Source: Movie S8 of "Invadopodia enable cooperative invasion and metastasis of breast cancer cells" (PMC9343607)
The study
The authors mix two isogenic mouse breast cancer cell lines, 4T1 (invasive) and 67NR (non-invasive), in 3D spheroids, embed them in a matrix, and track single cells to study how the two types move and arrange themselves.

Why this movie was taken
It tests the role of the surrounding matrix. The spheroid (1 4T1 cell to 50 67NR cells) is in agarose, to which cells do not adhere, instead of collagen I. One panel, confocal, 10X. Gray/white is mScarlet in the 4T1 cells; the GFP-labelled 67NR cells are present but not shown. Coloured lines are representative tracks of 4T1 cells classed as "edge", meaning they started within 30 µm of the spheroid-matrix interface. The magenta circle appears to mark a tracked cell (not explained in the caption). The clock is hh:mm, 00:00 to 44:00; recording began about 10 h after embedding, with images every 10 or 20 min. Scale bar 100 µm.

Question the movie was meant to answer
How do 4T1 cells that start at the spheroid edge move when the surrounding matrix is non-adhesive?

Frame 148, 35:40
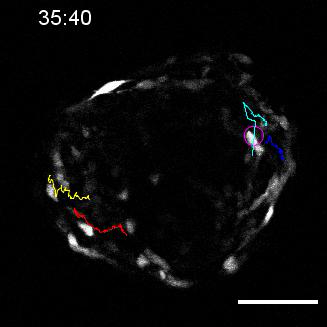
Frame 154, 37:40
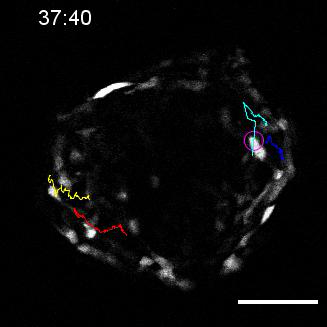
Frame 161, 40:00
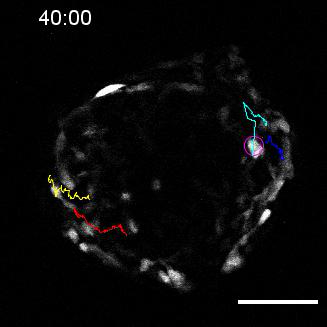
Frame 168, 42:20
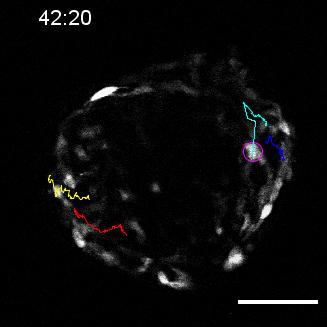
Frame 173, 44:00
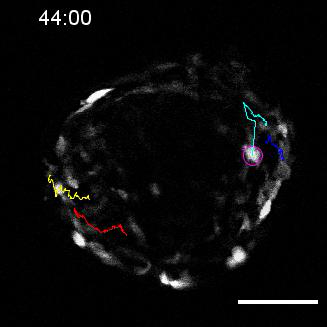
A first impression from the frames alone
4T1 bodies curve into rings, cups and shells around dark, cell-sized spaces: possible cell wrapping or cell-in-cell events. Seen: from about 41:20 two lower-rim bodies bend around a dark space and then open into a cup. Around 42:20-44:00 the adjacent branched body thins into a curved shell around another dark space. An arch around a dark area also formed on the flank at about 27:20-28:40, though it later resolved into two bodies. The dark spaces may hold unlabelled-in-view 67NR cells. Known: entosis is promoted by loss of matrix attachment and depends on cadherin contacts and Rho/ROCK contractility, and agarose is a matrix-detached setting. Inference: 4T1 cells could be wrapping or engulfing 67NR cells, simply be moulded around them, or border small lumens. The cup reopens, so stable internalisation is not shown.

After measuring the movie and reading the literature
Rim cells form brief cups, not proven engulfment
Late in one movie, one cup and one faint arc appear among the invasive cancer cells at the spheroid's lower rim, but the cup is made by at least two neighbouring cells, it stays open, and such outlines are no commoner than chance, so nothing shows one cell swallowing another.

The test that would decide this, GFP in the dark space or a fine z-stack, cannot be run: the two movies of this spheroid are one 4T1-only recording. What follows concerns 1 cup and 1 arc; 0 of 2 is seen to close or to take in a cell.

The shapes are real. At the lower rim two touching 4T1 bodies part from frame 163, and their lower ends meet by 167-168, giving a bright U. Solidity falls from 0.84-0.89 to 0.70-0.76, with no closed hole. The U is most complete for four frames (coverage 0.88) and partly opens again (0.69) by the end, as the first reader noted. Beside it a compact body dims and thins into an arc, whose coverage never exceeds 0.56.

The cup is not one cell bending round another. A small bright body and a longer dim one are already distinct and pass alongside each other hours before, and the authors' tracker circles two spots in the pair at frames 164-168. Two earlier C-shapes on the flank both resolved.

Ring-like outlines are not unusually common. With drawn tracks painted out, S8 has 13 hits in 23 frames against shuffled medians of 15.5-19.5, and S9 has 5 against 6-9.5. A cruder first shuffle had shown a small excess (1.48 against 1.28 per frame). Shuffling cuts cells and may inflate the null, so I claim only no excess. Rates cannot exclude a single true event.

The dark space says little: it is as dim as tissue or medium. With one 4T1 cell to fifty 67NR cells, a bent 4T1 cell will usually border something unlabelled (inference), and Fig. 4a shows 67NR cells throughout the agarose rim. At 10X, 0.4 NA and 15 µm z-steps, wrapping cannot be told from overlap.

Entosis fits poorly. It needs cadherin junctions between host and inner cell, and the paper found no E- or N-cadherin enrichment at 4T1-67NR contacts, though in 2D only. I found no mention of wrapping in the passages, agarose figures (Fig. 4, Fig. S6) or review file checked. The nearest opened papers are reviews; one warns that criteria for cell-in-cell structures are lacking. Nothing new is established.

Conclusion: ordinary packing and sliding of rim cells is about 85% likely; that cause is inferred. The open point is the arc, which seems to be one cell and is cut off by the end of the movie. GFP for frames 160-173 would show what it surrounds.

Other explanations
1) One 4T1 cell moulded around a 67NR neighbour without internalisation (the arc, 1 event): about 10%. For: shape. Against: open outline, coverage at most 0.56, no GFP.
2) Entosis or engulfment of a 67NR cell: about 3%, 0 events shown. For: non-adhesive matrix; entosis uses cadherins and ROCK. Against: no closed hole; cup made by at least two bodies; no E- or N-cadherin enrichment at 4T1-67NR contacts, although that was stained in 2D and not in agarose spheroids.
3) Small lumen or surface gap: not separable from packing; the space is nearly as dark as the outside. It is a version of the best explanation.
4) Rounding, division or movement through the focal plane: about 2% as the main cause, but may contribute: the arc dims (75 to 47) and the pair's summed intensity rises from about 45,000 to 57,000 over frames 164-173.

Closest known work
Nearest opened: PMC11059358 (passages), a review of entosis; same: cell-in-cell formation through cadherin and ROCK; differs: real internalisation, not shown here. PMC8534218 (passages), a review of cell-in-cell types; it says criteria are lacking, so a curved outline alone is not a diagnosis. Left as new: nothing established.
Listed by search only, not opened: PMC5505699 (mitosis-driven entosis), PMC3409234 (LIP-expressing breast cancer cells engulf neighbours), PMC9632905 (senescent tumour cells engulf neighbours). No paper on 4T1 wrapping 67NR was listed in 4 searches.

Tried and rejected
No GFP view of the agarose spheroid exists in the movies opened. S2 used as a stand-in: 1 hit, with green 41 and magenta 23 at its centre; uninformative. The 75% cut-off marks gaps between strands and places beside tracks, so was not used as evidence. The first shuffle (3 per frame) was replaced: excluding areas near tracks gave 13 observed against 14-30 in S8, and 6 against 2-19 in S9, but was unfair because sheared track pieces leave the mask; tracks were then painted out before shuffling. A persistent hit at (71,193) was a gap between two rim cells and a drawn track. Repeated frames and saturation do not explain the shapes. My first statement that the cup never reopens was wrong: coverage falls from 0.88 to 0.69.

